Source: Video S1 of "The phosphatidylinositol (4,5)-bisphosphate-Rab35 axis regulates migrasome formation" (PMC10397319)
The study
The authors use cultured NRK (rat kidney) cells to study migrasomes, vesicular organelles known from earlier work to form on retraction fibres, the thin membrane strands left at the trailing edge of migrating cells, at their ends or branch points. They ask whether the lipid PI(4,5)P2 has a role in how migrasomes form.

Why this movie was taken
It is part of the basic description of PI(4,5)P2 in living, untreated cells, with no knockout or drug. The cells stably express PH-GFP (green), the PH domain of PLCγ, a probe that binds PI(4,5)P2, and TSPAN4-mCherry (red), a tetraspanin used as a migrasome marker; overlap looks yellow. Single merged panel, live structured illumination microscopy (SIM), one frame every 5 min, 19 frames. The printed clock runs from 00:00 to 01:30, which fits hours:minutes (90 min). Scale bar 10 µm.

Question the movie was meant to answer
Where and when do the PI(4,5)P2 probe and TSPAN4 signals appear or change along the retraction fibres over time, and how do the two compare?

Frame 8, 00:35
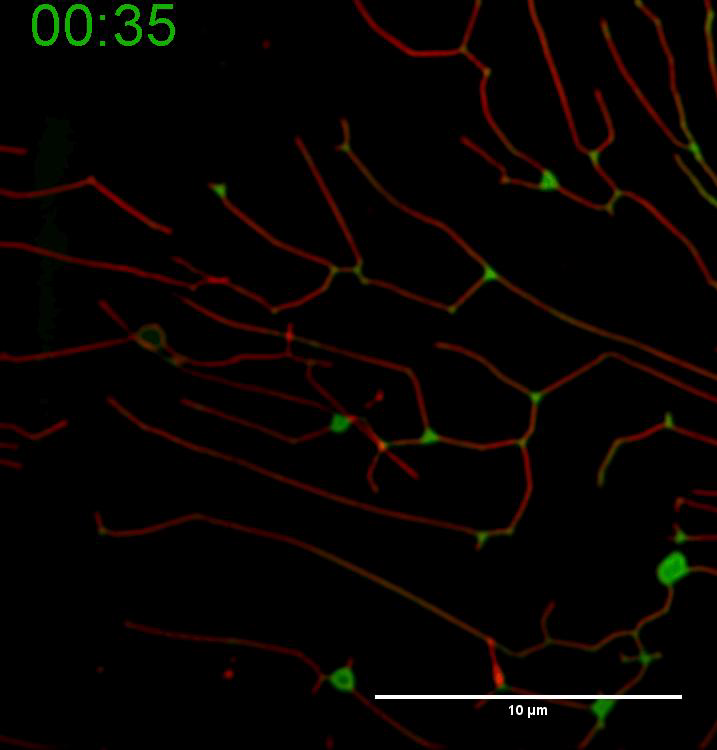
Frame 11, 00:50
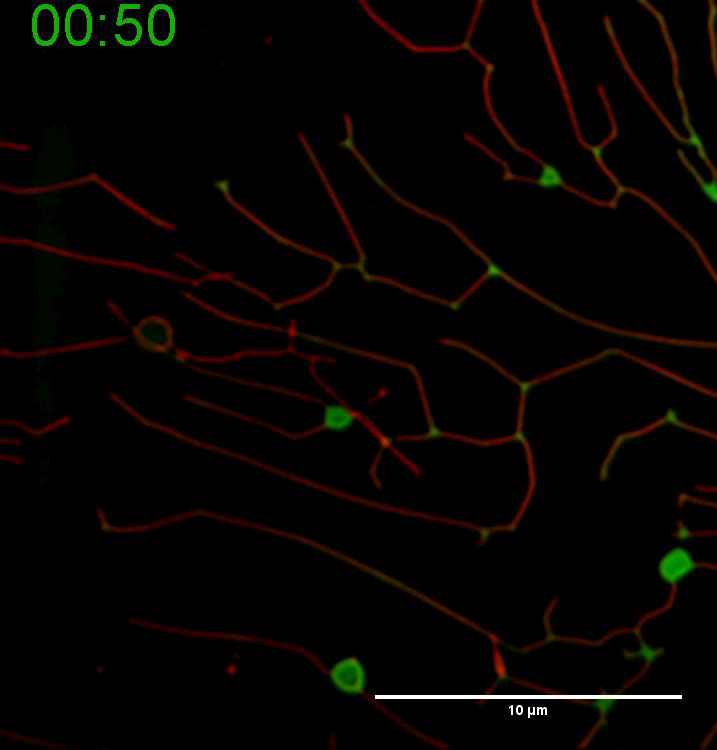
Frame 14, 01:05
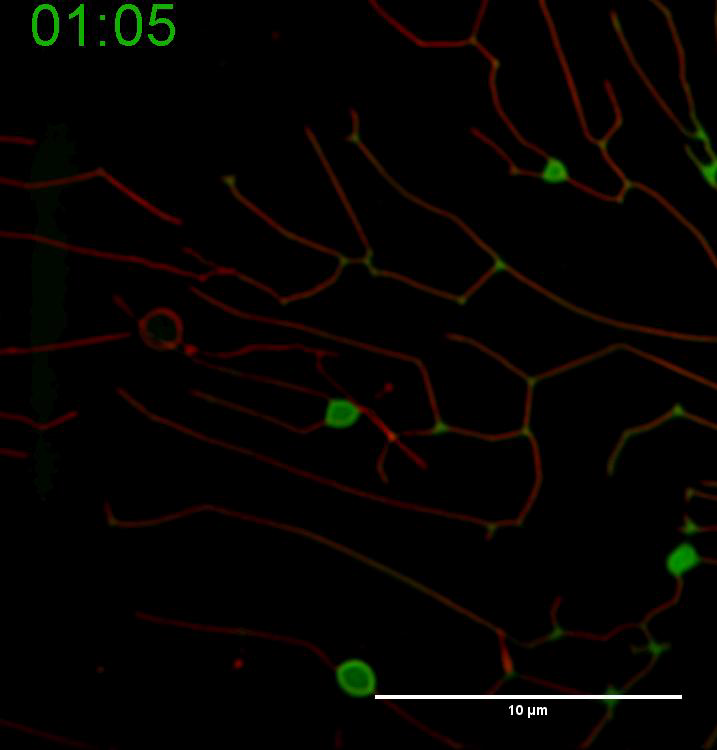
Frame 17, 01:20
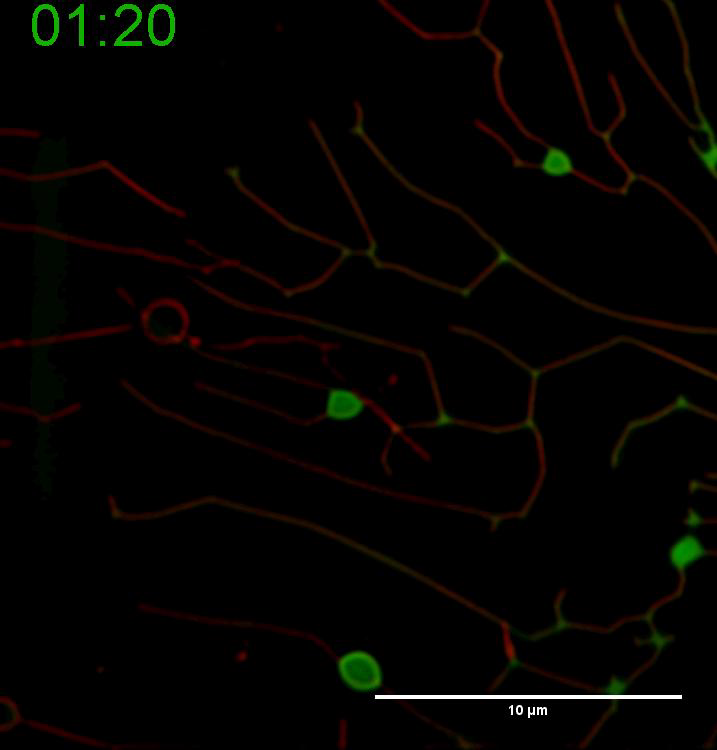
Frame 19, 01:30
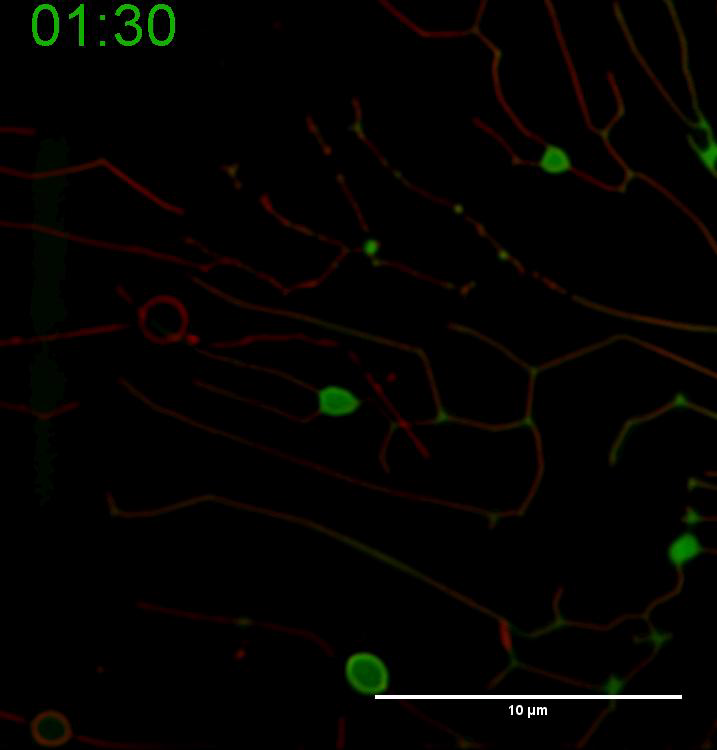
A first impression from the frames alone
A junction gains PH-GFP far from the first gap, then the whole connected set beads. Frames: at 01:25 a small gap is open in the long upper fibre, and in the same frame a distant junction of the connected network is already brighter in PH-GFP. By 01:30 most of that network is fragments and beads, while separate fibres just below remain smooth. Inference: severing may release tension and drive membrane and cytosol along the tubes, so that damage spreads through connectivity rather than proximity. Pearling of membrane tubes is known, but a break spreading through a retraction-fibre network would be a distinct way to disassemble it and shed small vesicles. The order of gap and brightening is not resolved.

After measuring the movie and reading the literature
A cut-off branch of cell trails beads throughout
In one movie, a thin trail left by a crawling cell opened a gap while a distant branch point brightened, and by the next frame most of the branched network beyond the gap had broken into beads while the cell-side stump and the measured neighbouring trails stayed smooth.

The cause of this event cannot be tested with these movies: nothing was cut on purpose, no light dose was varied, and frames are 5 min apart. The event itself is real.

Migrating NRK cells leave branched membrane tubes, and here one branched set falls apart at the end of the movie. At 01:20 the upper network is smooth. At 01:25 a small gap has opened in the fibre running back towards the departed cell. In the same frame one junction, 8.1 µm away along the tubes, carries 2.46 times its previous PH-GFP, with no rise in TSPAN4. By 01:30 most tubes beyond the gap are beads and fragments.

The pattern follows the gap. Irregularity of the TSPAN4 profile rises from about 0.1 to 0.20-0.41 in six of seven segments beyond it. The stump on the cell side stays at 0.08, and six of six control segments, one only 0.7 µm away, stay at 0.07-0.12. The far-left continuation is spared, and a separate rod breaks up in the same frame, so 'the whole connected set' is too strong.

Video S5, with other probes, gives a second case: a fibre cut by 00:10 is smooth to 00:25 and in pieces by 00:30, its measured neighbours intact. Against this, three breaks in Video S2 and one earlier break in this movie led to no beading in the time watched. Beading followed 2 of 6 breaks, so a cut is not sufficient.

The proposed tension release driving membrane and cytosol along tubes is mostly unsupported. Confinement to a connected piece fits. A tension pulse does not: the gap edge does not visibly recoil, S5 waits 15-25 min, and an S2 fibre recoils without beading. Flow into the junction is not shown, since green in the distal set falls overall. That junction may simply be recruiting the PIP2 probe, the paper's own theme; another stepped 2.35-fold without beading. I favour loss of continuity with the cell destabilising the detached tube, with light or fibre age as possible helpers. This is inference.

The parts of the source paper that I examined, including Figs 1 and 2 tied to these movies, do not discuss it; Figs 3-5 and six supplementary figures stayed unopened. The phenomenon is known: a review says broken retraction fibres pearl into retractosomes, another that these form within minutes. The primary retractosome paper was not available to read. What may be new is small: branched extent and a spared stump in one network, and a delay in one fibre. It is a new case of a known kind.

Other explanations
1. Tension or pressure change first, gap second (about 15%). For: gap and J2 brightening first appear in the same frame; junctions bulge preferentially when tension rises (PMC11900186). Against: beaded and smooth tube meet at the gap; in S5 the cut comes first.
2. Light damage as main cause (about 15%; plausible helper). For: late frames, red down to about 40%, rod breaks in the same frame. Against: equally lit neighbours of similar brightness stay smooth. Untested: no light-dose series.
3. Shared age, adhesion or composition of that fibre set (about 15%). For: four of six breaks do not lead to beading, so some fibres are more fragile than others; connected branches share history. Against: the stump of the same fibre stays smooth (n=1).
4. For the junction alone: ordinary recruitment of PH-GFP to a future migrasome site, coinciding with the gap (about 50%). For: this is the paper's main result, TSPAN4 did not rise, another junction steps 2.35x without beading. Against: ten flat frames, then the step in exactly the gap frame.
5. Imaging artefact (under 3%): excluded by same-frame controls.

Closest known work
Nearest: PMC7617726 (opened): retractosomes form following breakage of retraction fibres, during which the membrane pearls into beads on a string. Same: break, then beads. Left as possibly new: beading of several connected branches, a smooth cell-side stump (n=1), and a wait between cut and beading (n=1, S5).
PMC11473597 (opened): retractosomes, 50-250 nm, form along fibres within minutes, citing Wang et al. 2022, Cell Research. That primary paper was not found in the open search and not read; it may already show all of this.
PMC11900186 (opened): tension rise bulges tube junctions preferentially. Differs: tension raised by hypotonic medium or aspiration, no break.
PMC9950420 (opened): tension jump pearls tubes, TSPAN4 tubes rupture more, swellings survive. Differs: tubes pulled from vesicles; swelling precedes rupture.
PMC8973397 (abstract seen): severed axons fragment after a calcium rise. Analogy only.

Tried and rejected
First profile measurement with global drift values gave false irregularity in frame 14, and one control (K6) was mistraced and dropped; repeated with local alignment. A spurious rise at junction K2j vanished with per-junction tracking. Conservation of green, tested as a sign of flow into J2, failed: the total fell. 'Every break causes beading' was rejected (2 of 6 breaks). 'The whole connected set beads' was narrowed to six of seven segments beyond the gap, with L also spared.

